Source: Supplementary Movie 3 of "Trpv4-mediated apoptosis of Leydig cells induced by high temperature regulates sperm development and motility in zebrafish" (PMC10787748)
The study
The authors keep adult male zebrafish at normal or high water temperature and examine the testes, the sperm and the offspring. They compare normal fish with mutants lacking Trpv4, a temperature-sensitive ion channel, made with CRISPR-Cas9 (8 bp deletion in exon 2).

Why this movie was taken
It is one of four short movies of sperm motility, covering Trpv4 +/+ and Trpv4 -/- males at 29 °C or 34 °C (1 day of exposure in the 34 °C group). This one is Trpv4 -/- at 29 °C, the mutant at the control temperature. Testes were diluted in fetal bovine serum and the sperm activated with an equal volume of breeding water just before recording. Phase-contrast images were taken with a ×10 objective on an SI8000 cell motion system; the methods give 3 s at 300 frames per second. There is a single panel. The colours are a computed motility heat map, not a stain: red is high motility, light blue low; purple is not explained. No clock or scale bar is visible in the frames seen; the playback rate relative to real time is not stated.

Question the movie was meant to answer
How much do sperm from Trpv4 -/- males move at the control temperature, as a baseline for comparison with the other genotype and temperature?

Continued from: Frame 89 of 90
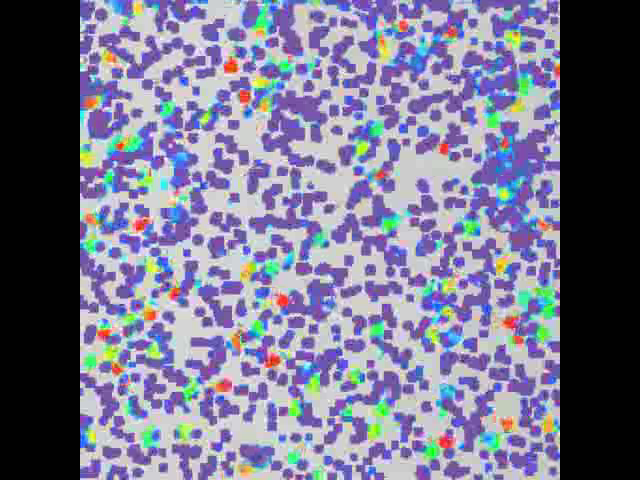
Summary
Zebrafish sperm swim when a fall in osmolality triggers ion fluxes, and ATP-driven dynein then bends the flagellum. That trigger comes from other work. Here the sperm lack Trpv4 and had been activated just before recording. If the 90 frames span 3 s, each is about 0.03 s, though only about every second frame holds a new image.

At frame 1 (0 s), a scattered minority already scored high among many low-scoring cells. By frame 4 (about 0.1 s), fast sperm were advancing in different directions past cells that held their places, so flagella rather than bulk flow drove them. Most headings stayed nearly straight: the median turn along a followed path was about 12°. High scorers travelled about 1.7 times as fast as intermediate scorers, which were mostly slower swimmers rather than cells beating in place.

Individual scores often dipped and recovered with little change in pace, probably through head wobble, overlap or loss of focus. Several sperm crossed the clump's outline, three of them closely followed and without measurable slowing (frames 37-65, about 1.2-2.1 s; 69-89 and 65-89, about 2.1-3 s). Others slowed there: one nearly stopped at the edge (31-35) and probably turned along it, and one paused inside (78-84) before moving on. At frame 89, independent swimmers remained, most cells were still in place, and neither recruitment nor a shared decline was evident.

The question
The movie answers this partly. At 29 °C, sperm from this Trpv4-/- sample can activate and swim: directional travel is clear in frames 4-13 and 32 and persists at 89. Fast movers are a small minority. High scores cover only 1-2% of the marked area and intermediate scores 11-13%; most of the rest carries the unexplained, lowest-looking code, and about three quarters of that area stays in place throughout. High-scoring spots number roughly 20-25 in most frames, with no trend (23 at frame 1, 18 at 49, 22 at 85).

The paper's other movies help. Wild-type sperm at 29 °C show a similar number of high scorers (17-29), equally fast and straight, but far fewer intermediate scorers. So this mutant sample shows no loss of fast swimmers at the control temperature. At 34 °C the wild-type sample keeps few high scorers (1-6), while the mutant keeps 26-39. Each is one short recording and the score scale may differ between files, so this is a hint, not a test.

The movie gives no calibrated speed or reliable motile fraction, because still objects may include immature or dead cells. Firm conclusions on Trpv4 or heat require replicate males.

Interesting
1. Still and swimming cells lie side by side in the same diluted medium. Sperm may differ in maturity, viability or activation threshold, or serum may have blunted the osmotic drop. The contrast is certain; its cause is not. Viability and mitochondrial dyes, a germ-cell marker and graded dilution could separate these explanations.

2. Most swimming sperm keep nearly straight courses, suggesting a fairly symmetric beat and moderate flagellar Ca2+. In other work, zebrafish sperm swim on gently curved paths until Ca2+ is released inside them, then turn in tight arcs and spin (PMC4749565). I am confident of the paths but unsure of the Ca2+, and the recording is short. Flagellar imaging at higher magnification with a Ca2+ indicator, in both genotypes, would test this.

3. Several sperm cross the clump, some at the pace they had outside. They probably pass over or under it, since pushing between packed cells should slow them, as it may have slowed the two that paused. Movement within its outline is fairly certain, the route is not, and overlapping marks may confuse identities. Fast focal stacks with labelled heads, or microchannels of graded crowding and viscosity, could test this.

